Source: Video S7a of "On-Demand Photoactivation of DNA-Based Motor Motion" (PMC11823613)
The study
The authors use light to control DNA motors in a cell-free system. The motors are 5 µm silica beads coated with DNA "legs" that can bind RNA "fuel" on a gold-coated chip; the enzyme RNase H cuts RNA paired with DNA.

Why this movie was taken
It tests the "brake" design. The fuel is covered by photocleavable blocking strands, and photocleavable DNA stalling strands on the chip pair with complements on the beads. UV (375 nm) is meant to cut both. Left: brightfield. Centre: Cy3 on the RNA fuel (red), quenched while the blocking strand is bound, brighter where it is released, and lost where fuel is cut. Right: merge. A small top-left region was activated beforehand for focusing, according to the methods. 100× objective, one frame per 10 s, 35 min; clock printed as min:s. Scale bar value and UV time are not stated for this video.

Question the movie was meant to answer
How do the beads and the Cy3 signal behave before and after UV exposure?

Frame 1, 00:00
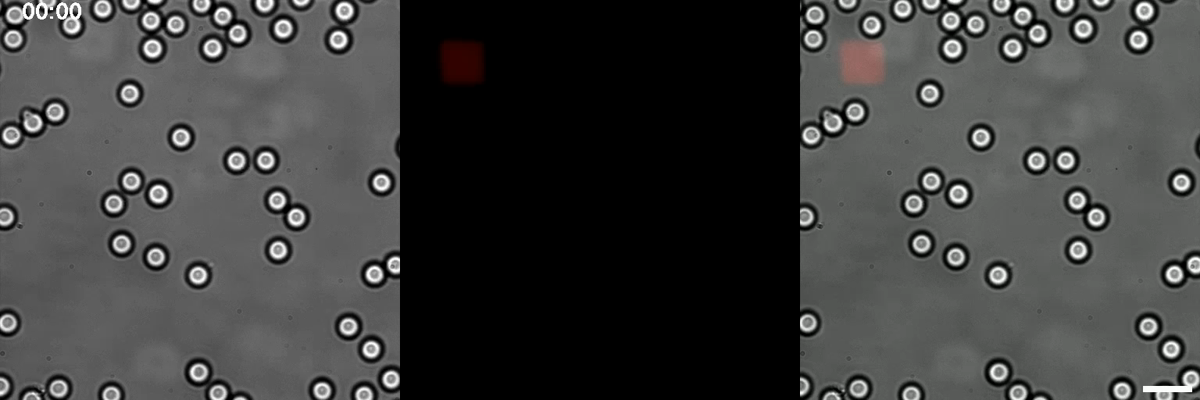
Each bead is a burnt-bridge motor: its many DNA legs pair with RNA fuel on the chip, RNase H cuts the RNA in those hybrids, and the freed legs bind fresh fuel next door. In other work on such motors, this biases the bead to roll away from fuel it has already consumed, leaving a track depleted of Cy3.

Here two locks are added. Blocking strands cover the fuel so that legs should find little to bind, and stalling strands tether the bead through pairing that involves no RNA, which RNase H therefore should not cut. UV should open both, and the experiment asks whether the beads hold still until then and roll afterwards.

At time zero the fuel appears blocked. Cy3 is dark across the chip, including under the central beads, as expected if the blocking strands still quench it. The small pre-activated square is the exception: its even Cy3 signal shows that intact, labelled fuel is present and that light can release the blocker. No bead sits in that square, so it says nothing about motion. The beads lie scattered, mostly as singles with some close neighbours. They are probably tethered, but one frame cannot show that they are stationary, and darkness alone cannot separate quenched fuel from missing fuel.

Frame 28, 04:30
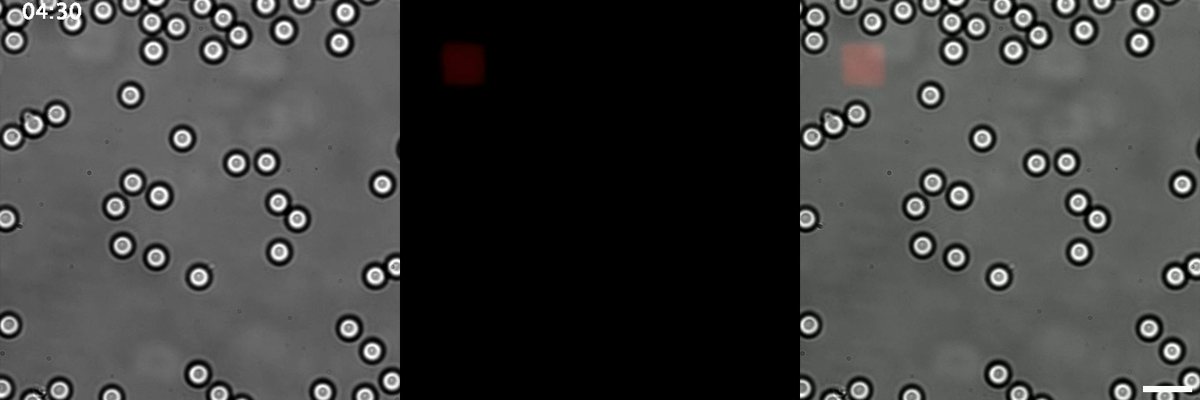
The brake holds through these four and a half minutes: no bead rolls, and the fuel stays blocked. The beads keep their spacing to within a small fraction of a diameter. Their slight common shift is shared by the activated square, so it is stage drift rather than motor activity.

This strengthens the earlier guess of tethering. In the same study's blocked-fuel design without stalling strands, unlit beads wander, typically by about half a diameter and in some cases by a whole one, over the same time. The stalling duplexes probably provide the hold, although that was a separate preparation, and residual leg-fuel pairing or nonspecific sticking would look the same until UV tests them.

Cy3 remains dark outside the square, so the blocking strands show no detectable spontaneous release, and the imaging light does not visibly uncage the fuel. Inside the square, the signal stays even and about as bright. That fits unblocked RNA surviving where no DNA legs reach it, since RNase H needs an RNA-DNA hybrid to cut.

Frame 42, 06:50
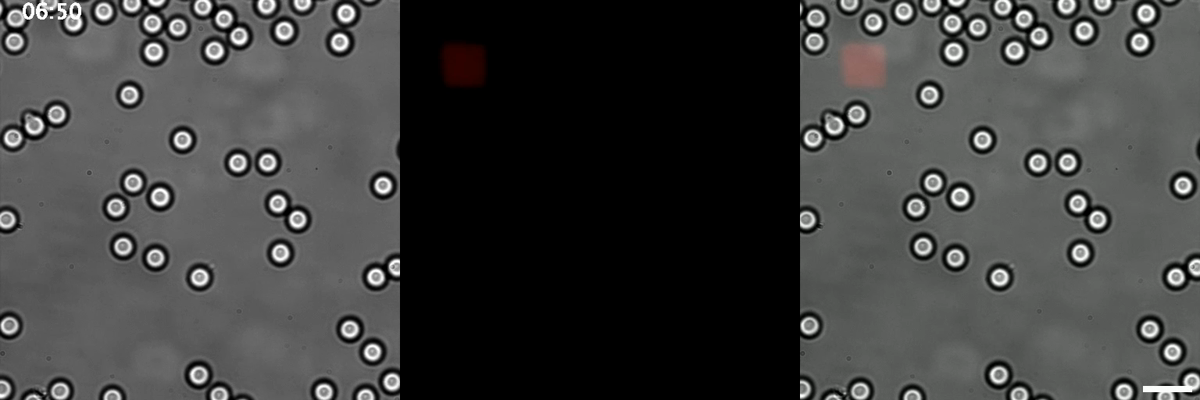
The motors stay locked through almost all of these 140 seconds, and only the last frame hints that the tethers have begun to loosen. Isolated beads and close neighbours alike keep their places. One bead of the lower left group is an exception, creeping in a single direction by nearly a tenth of a diameter, so its hold has some give.

At 06:50 the small steps grow: about seven of the central beads shift at once, where no more than four did in any earlier ten seconds, and one at the upper left jumps by almost a tenth of a diameter. Beads toward the margins stay as still as before. This is near the measurement limit, but it could be the first stalling duplexes failing.

The long hold suggests that many stalling duplexes share the load on each bead. If RNase H is already active here, it has not released the beads, which is expected for tethers containing no RNA. Nonspecific sticking remains possible.

Cy3 stays dark around and beneath the beads, so no uncaging is visible yet, although a faint rise could lie below the display threshold. The pre-activated square keeps its brightness and fairly sharp edges, consistent with released fuel remaining anchored to the chip.

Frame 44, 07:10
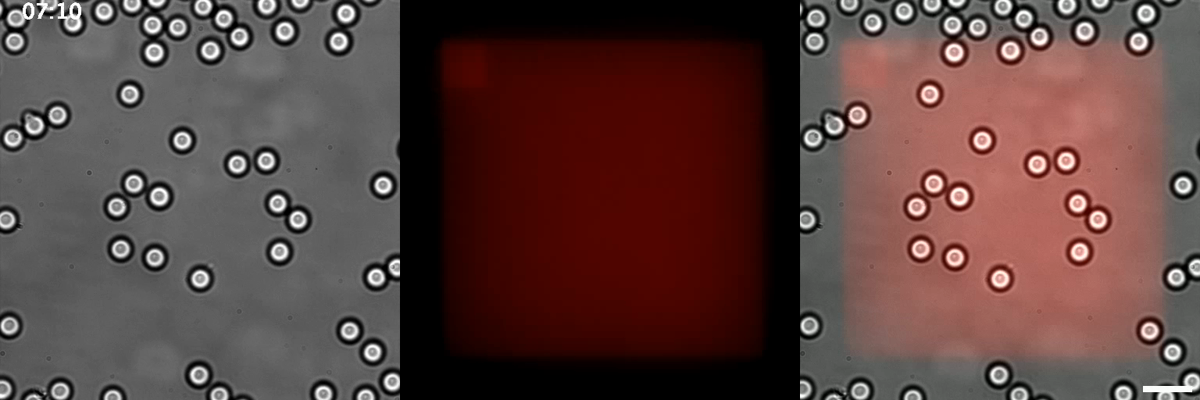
UV has now opened the fuel lock, and the brake appears to be letting go. Cy3 rises faintly at 07:00 and strongly by 07:10, within a sharply limited square around the central beads, so the blocking strands are leaving the fuel only where light fell. The stepwise rise probably reflects continued exposure plus the time cleaved blocker pieces need to fall off. It also shows that the earlier darkness was quenched fuel, not missing fuel. The pre-activated square brightens somewhat too, suggesting its uncaging was incomplete.

A few beads inside the lit area start to shift, by roughly a tenth to a sixth of a diameter and in different directions, while beads outside hold still, as do many inside. This points to UV cutting stalling duplexes and argues against permanent sticking for the beads that shifted. Yet these steps could be either Brownian motion after release or early rolling. No depleted tracks are visible, so RNase H-driven consumption of fuel is not yet shown.

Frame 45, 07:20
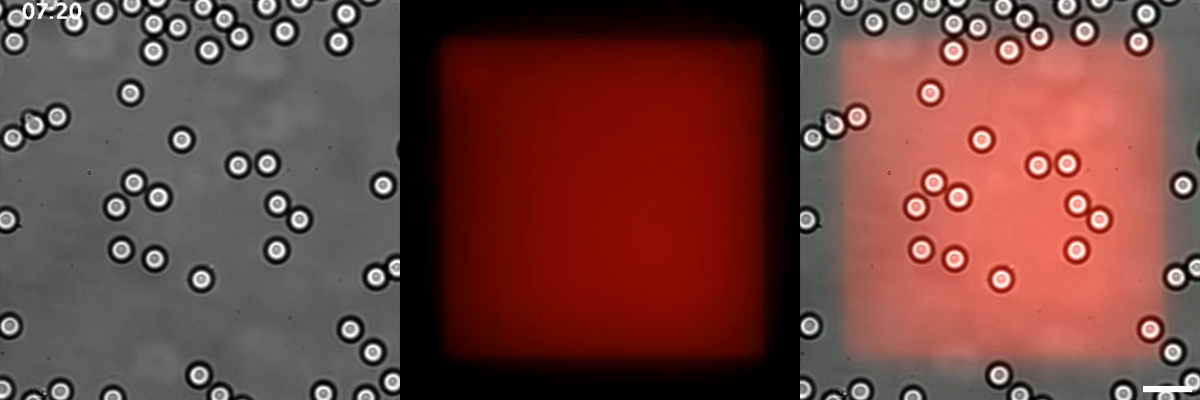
The fuel lock keeps opening: Cy3 rises by about two-thirds in displayed brightness across the lit square within ten seconds, so much more RNA is losing its quenching blocker. UV may still be cutting strands, or pieces already cut may still be dissociating. The pre-activated corner brightens too and now almost merges with its surroundings, which supports the earlier reading that its first uncaging was partial. Beyond the square the fuel stays dark, so blocker release remains confined to the light.

The motors respond more slowly than the fuel. A few beads in the lit area, including one of the upper close pair and one at the lower right of the group, shift by about a tenth of a diameter, while most others move by only about a twentieth. These beads are probably loosening as their many stalling duplexes fail, but Brownian jiggling or new leg-fuel binding could look the same. No clear Cy3-depleted tracks appear, so RNase H-driven rolling remains unproven.

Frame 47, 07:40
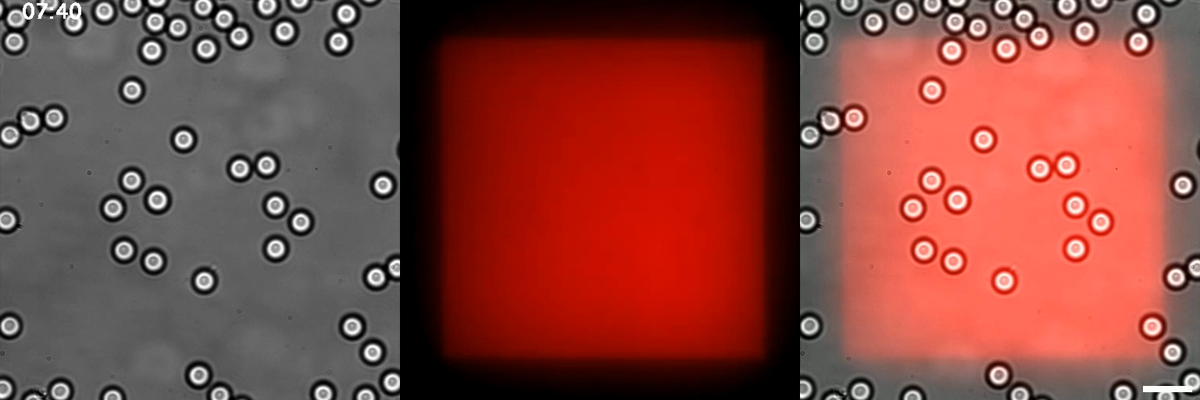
The brake has now released across the lit square, and the beads are probably starting to roll. Nearly every bead inside drifts a tenth to a sixth of a diameter in twenty seconds, and most keep their heading over both ten-second steps, with different headings for different beads. That persistence favors RNase H-biased rolling over Brownian wandering. The small steps also suggest legs already grip the fresh fuel, since a free bead should jitter farther. Two steps per bead cannot settle this.

At the lower right edge, a bead in the light moves while its neighbor just outside stays put, so release follows UV locally. At the left margin, however, the two beads beyond the visible edge shift together, in parallel and by about a fifth to a quarter of a diameter, farther than the lit beads. Stray UV may have cut some of their tethers, and their parallel path suggests they are linked or pressing on each other.

Cy3 keeps rising, so blockers are still leaving the fuel. Very faint Cy3-poor spots, only two or three percent deep, begin to show beneath a few beads, most clearly one of the upper close pair. They could be the first fuel cutting, or simply slower unblocking under the bead.

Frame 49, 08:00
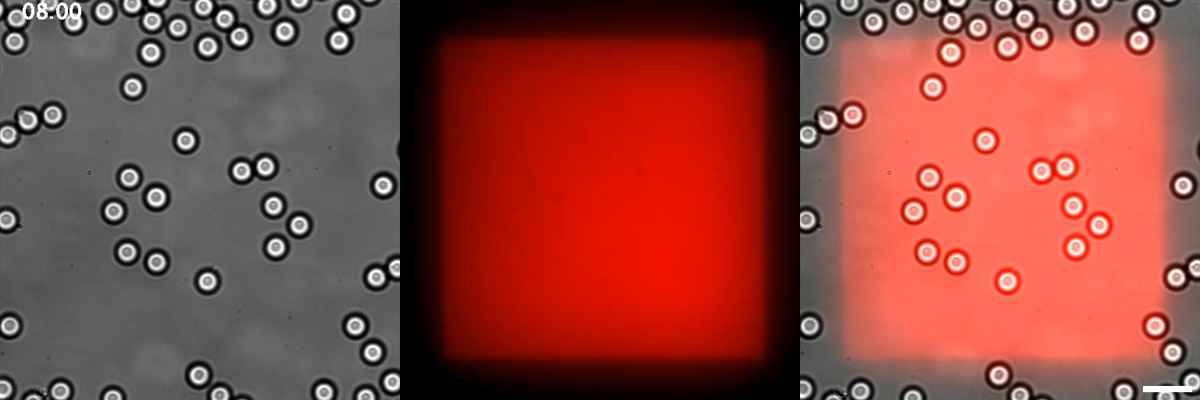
The brake stays off, and the motors are probably starting to roll by cutting fuel. Beads in the lit square move about a tenth to a sixth of a diameter in twenty seconds, roughly 2 µm/min at most. Several, such as the lower beads of the left group and the lowest central one, hold the same heading through both ten-second steps. Neighbors take different headings, so flow is unlikely. The upper close pair has come into contact.

Faint Cy3-poor marks now lie beneath or just behind several beads, strengthening the case for RNase H cutting leg-bound RNA. They are weak, so slower unblocking beneath the bead or a bead's optical effect could also explain them.

Cy3 rises more gently, suggesting that most blockers have left. The neighbor outside the lower right edge still holds, and the two outer left-margin beads have stopped again after their joint shift. One bead just above the lit square jumps by about an eighth of a diameter in ten seconds. Faint UV spill may therefore cut some tethers at the margins without freeing a bead to roll.

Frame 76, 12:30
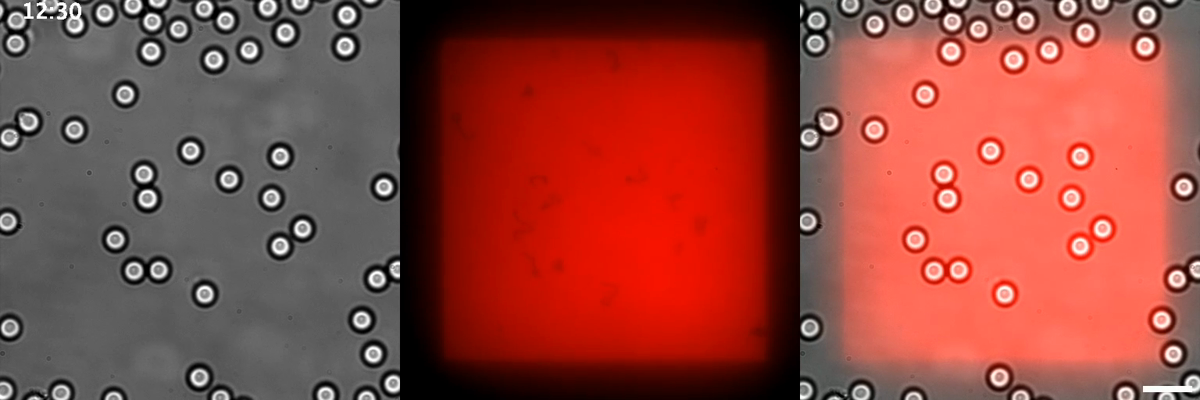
The released motors are now rolling by consuming fuel. Cy3-poor marks have deepened and lengthened into short, often curved tracks over these 270 seconds. Several stay at places the bead has already left, as behind the lower left beads, so slow unblocking or an optical shadow beneath the bead no longer explains them well. RNase H cutting leg-bound RNA, which frees its Cy3 fragment, probably does.

The beads cover only about a tenth to just over one diameter net, yet they are no slower than at first: over single minutes they typically make 1.4 µm/min, and turning keeps their net travel short. The outermost left bead moves inward, then swings back out. The upper close pair separates again, each bead heading away from the other, so their contact did not bind them.

Light still sets the boundary. The lit member of the left-margin trio rolls about one diameter inward while its two outer neighbors hold. A bead straddling the upper edge, where Cy3 is a bit under half as bright as at the center, sits still until about 11:10 and then rolls in. Partial uncaging probably left enough tethers to delay it. Cy3 peaks near 09:00 and later dims slightly overall, probably from photobleaching, since the tracks remain local.

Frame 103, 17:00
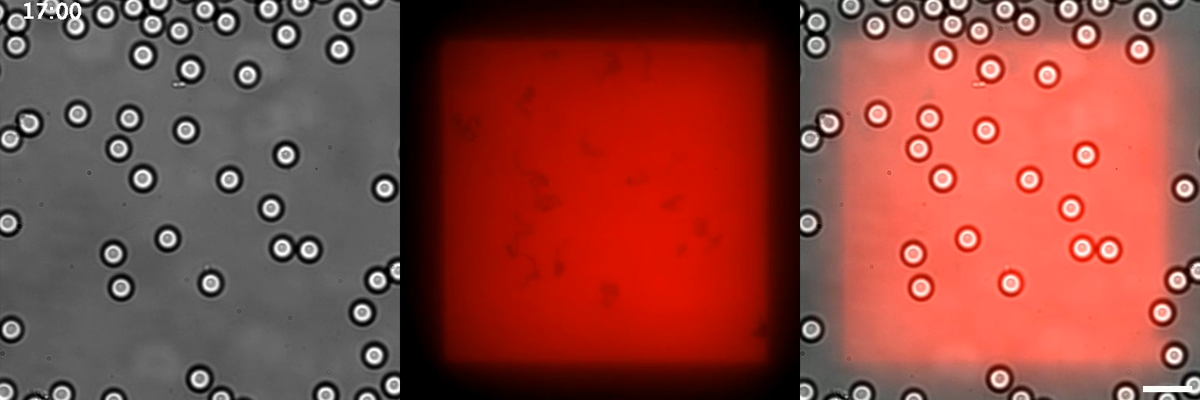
The motors keep rolling on unlocked fuel, with no sign of general stalling. The faster beads now travel about one to one and a half diameters net in 270 seconds, up to roughly 1.5 to 2 µm/min, somewhat farther than over the last interval. The touching lower left pair separates, one bead heading upward mostly after 14:00 and the other down and away. Beads just inside the upper edge also roll inward.

Cy3-depleted tracks lengthen and new ones appear, including one where the left-margin bead swings back and forth. Old marks persist, so consumed fuel is not replaced. Dwell sites are broad and dark, while the upward run leaves only a faint trail, probably because a faster bead cuts a smaller share of the fuel it crosses.

A central bead and the inner member of the right pair barely move. Surviving tethers or locally spent fuel could hold them. Most unlit beads stay put, so the brake still works there.

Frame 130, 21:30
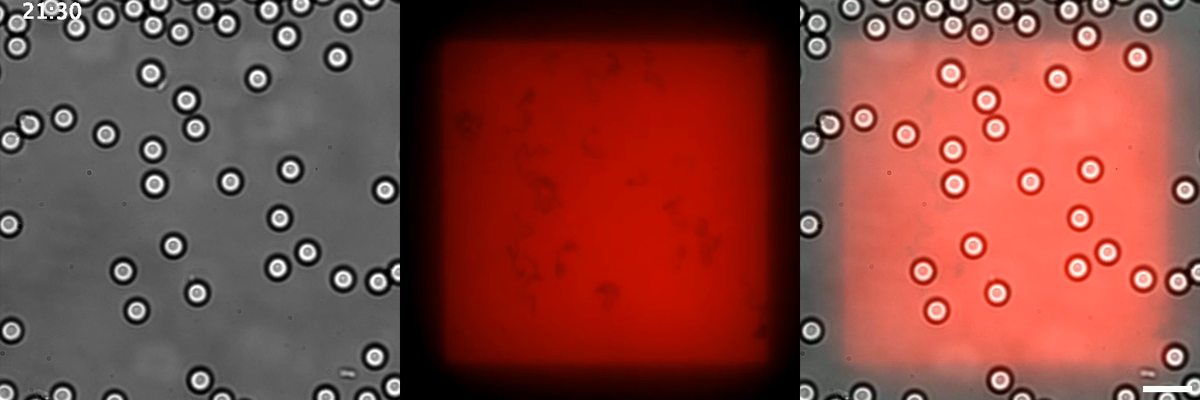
The motors keep rolling, still mostly on curved paths. A bead at the lit square's lower right edge travels about one and a half diameters, upward and inward, as far as any bead here and roughly 1.5 to 2 µm/min. One left-hand bead heads inward a similar distance. The inner member of the right pair, which barely moved before, now rolls about three-quarters of a diameter. Either its last tethers have failed or it has found fresh fuel, so that stall was temporary. The central bead stays put, suggesting surviving tethers or sticking.

Encounters do not bind the motors. Two left-hand beads touch from about 17:20 to 19:20 and then part. The outer member of the right pair leaves its partner and swings up close to the bead above around 20:20, passing within about an eighth of a diameter without touching, then moves away.

Old Cy3-depleted tracks persist and extend. One nearly closes into a ring beneath a bead that doubles back locally, as expected if its legs avoid spent fuel but can circle what remains. Overall Cy3 dims further, probably by photobleaching, while most unlit beads hold.

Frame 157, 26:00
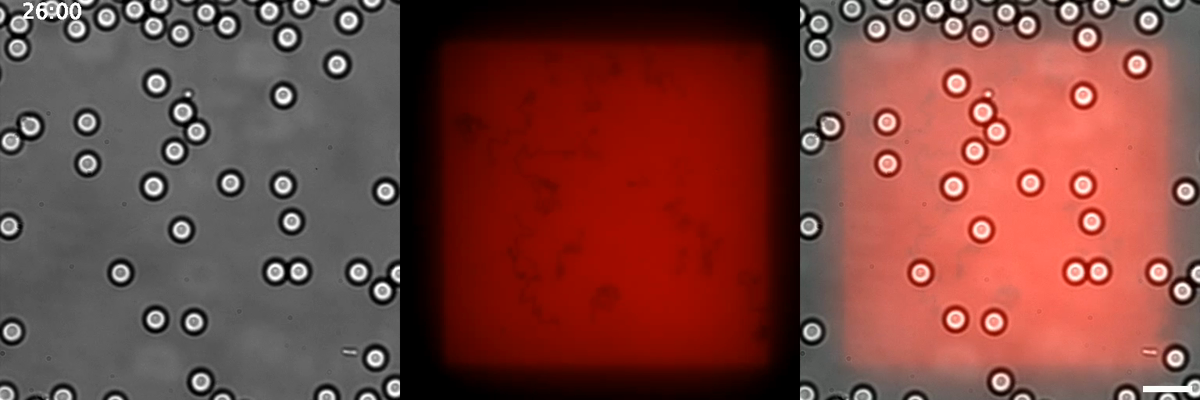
The motors are still rolling nineteen minutes after unlocking, and the faster ones have not slowed: they cover one to one and a half diameters net, up to roughly 1.5 µm/min. The upper right bead keeps a fairly steady heading, and the lower central bead leaves its broad Cy3-poor patch mainly after 23:40, rolling down about a diameter.

A left-group bead rolls straight inward over fresh fuel, and a thin, straight Cy3-depleted track appears along its route. Two left-hand beads meet around 23:40, then one turns away, so contact again does not bind them. One upper central bead instead swings around a nearly still partner.

More beads are parking than before. Those barely moving include the ones over the near-closed ring and the lower left marks, probably held by spent fuel or remaining tethers. The central bead has a small mark beneath it, so its legs probably cut some fuel without freeing it.

At the right margin, just beyond the lit edge, one of two touching beads twitches and returns, then jumps by about a third of a diameter around 25:20 while its lit neighbor is pressed against it. The neighbor probably pushed or pulled it. Other unlit beads hold. Cy3 dims further, probably by bleaching.

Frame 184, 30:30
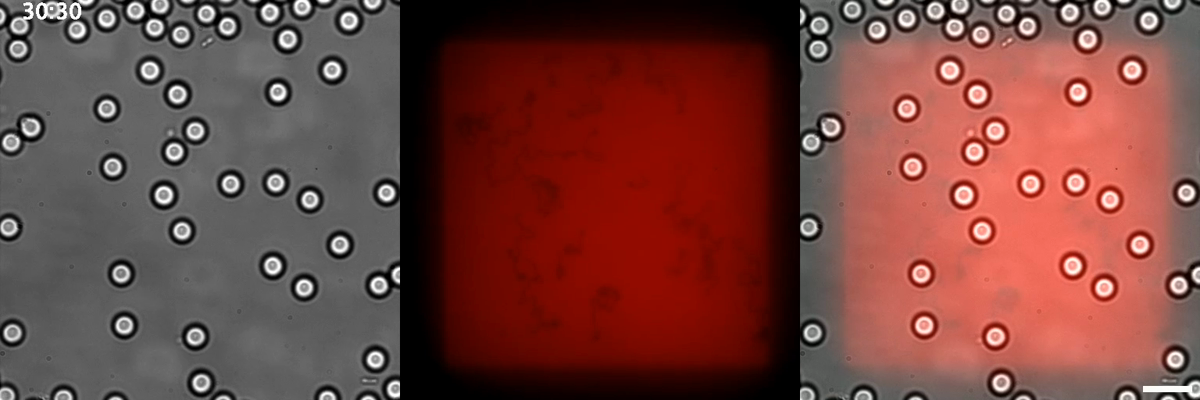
The faster motors keep rolling 23 minutes after unlocking, so enough fuel and RNase H activity remain. They cover about 1.3 diameters net, still roughly 1.5 µm/min. They include the bead near the lower right edge, heading up and inward, and a lower bead that rolls outward mainly after 27:30. The touching right pair separates by 27:30, and its outer member then curves down and back.

The bead over the near-closed ring, held earlier, creeps out by about half a diameter, mostly after 28:20. Its legs probably reached fuel beyond the spent patch, so that hold was not permanent. Five or so others, including the central bead, stay put and may be tethered, stuck or surrounded by spent fuel.

A thin Cy3-depleted tail extends beneath the lower central bead as it rolls down, then stops near 27:50; the mark beneath it deepens afterward, so its legs probably go on cutting fuel in place. Old tracks persist and overall Cy3 dims.

The right-margin bead that was displaced during contact snaps back at 27:00, once its lit neighbor has moved off, to almost exactly its original place and then holds. That return argues against weak uncaging and slow rolling: the bead probably stayed anchored and was only deflected. Other unlit beads hold.

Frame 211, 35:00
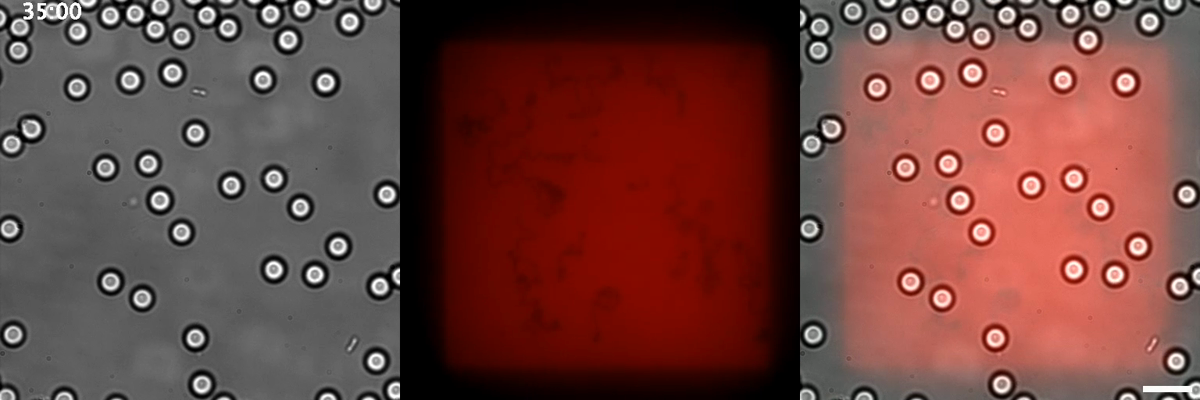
Some motors are still rolling nearly 28 minutes after unlocking, so unlocked fuel and RNase H still support motion. The fastest cover about 1.4 to 1.5 diameters net, again roughly 1.5 µm/min: one upper left bead moves outward and a lower left bead rolls inward. Two upper beads touch around 33:20 and part. Another leaves its central partner, passes within about a fifth of a diameter of the bead by the former ring near 32:40, then turns away.

A curved Cy3-depleted track now follows the upper right bead's route, and old marks persist, consistent with fuel being cut without replacement.

Parking has become common: about six lit beads barely move, against one in the interval after 12:30. One is the lower central bead, still at the end of its own tail over a deep Cy3-poor spot. Another is the bead from the lower right edge, among the fastest earlier, which has halted near the right of the group. Both rolled freely before, so local fuel loss or new sticking is more likely than tethers that never opened.

Unlit beads hold, including those just outside the right edge. UV thus separates held from rolling beads, but because it opens both locks together, this movie alone cannot say how much hold came from the stalling strands.

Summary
Each bead is a burnt-bridge motor: DNA legs bind RNA fuel, RNase H cuts the paired RNA, and the freed legs bind fuel nearby. Until about 06:40 both locks appear closed. Beads hold position, and Cy3 stays dark except in the pre-activated square. At 06:50 small shifts increase among the central beads, and at 07:00 to 07:10 Cy3 rises within the sharply limited illuminated area as blocking strands leave the fuel. It brightens strongly by 08:00 and peaks near 09:00. By 07:40 nearly all lit beads drift with different, persistent headings. By 12:30 Cy3-depleted tracks lie where beads have been, so the motors are probably rolling by consuming fuel. They continue to 35:00 on often curved paths. The faster ones keep their pace throughout, near 2 µm/min over single minutes and one to one and a half diameters net per 270 seconds. More beads park with time, from none of the central ones at first to about six of 17. Old tracks persist, so cut fuel is not replaced. Overall Cy3 slowly falls to about half its peak, probably from bleaching. Most unlit beads hold.

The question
The movie answers the descriptive question clearly. Before UV, beads stay in place and the fuel stays quenched. After UV (07:10 to 08:00), Cy3 rises only where light fell, and beads there begin moving. From 12:30 to 35:00 they roll while local Cy3 is lost along their paths; the tracks are plain at 21:30 and 35:00, and depletion closely follows where beads spent time. Unlit neighbors mostly hold, an internal control for timing and location. The second video of this experiment shows the same hold, release and later parking.

It answers only partly how the brake works. UV opens both locks together, so this movie cannot divide the hold among stalling strands, blocked fuel and reversible sticking. The same study's unlit movie without stalling strands helps: those beads wander, typically by half a diameter in 270 seconds and with no persistent heading, so blocked fuel alone does not pin a bead. It was a separate preparation. Without a no-RNase H control, enzymatic rolling is strongly supported, not proven.

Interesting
1. Fuel loss grows with the time a bead spends at a place. By the end, sites occupied for about 20 to 50 seconds are roughly 8% dimmer than unvisited fuel, and sites occupied longer than about 100 seconds roughly 13%, where it levels off. A fast motor probably cuts a smaller share of the fuel it crosses. Fairly sure of the trend; blur and background make the depths minimum values. Test: correlate speed with depletion depth, varying RNase H concentration.

2. Motors park rather than slow down. Moving beads keep their speed while the number standing still rises, as it does in the second video. Some restart (the inner right-pair bead by 21:30, the near-closed-ring bead by 30:30), and some that rolled well stop, as the lower central bead does over a deepening Cy3-poor spot. Spent fuel, sticking or surviving tethers could each explain parking. The trend is clear, its cause uncertain. Test: uncage fresh fuel next to parked beads, and vary stalling-strand density.

3. The light edge looks graded. A bead straddling the upper edge waits about four minutes after UV before rolling in, two left-margin beads and one above the edge jump once and hold again, and a right-margin bead is displaced around 25:20 while touching a motor, then snaps back at 27:00 to its old place. Partial uncaging probably cuts some tethers and leaves others. Moderate confidence, since contact with neighbors also matters. Test: project graded UV and measure release delay against Cy3 uncaging, using well-separated beads.

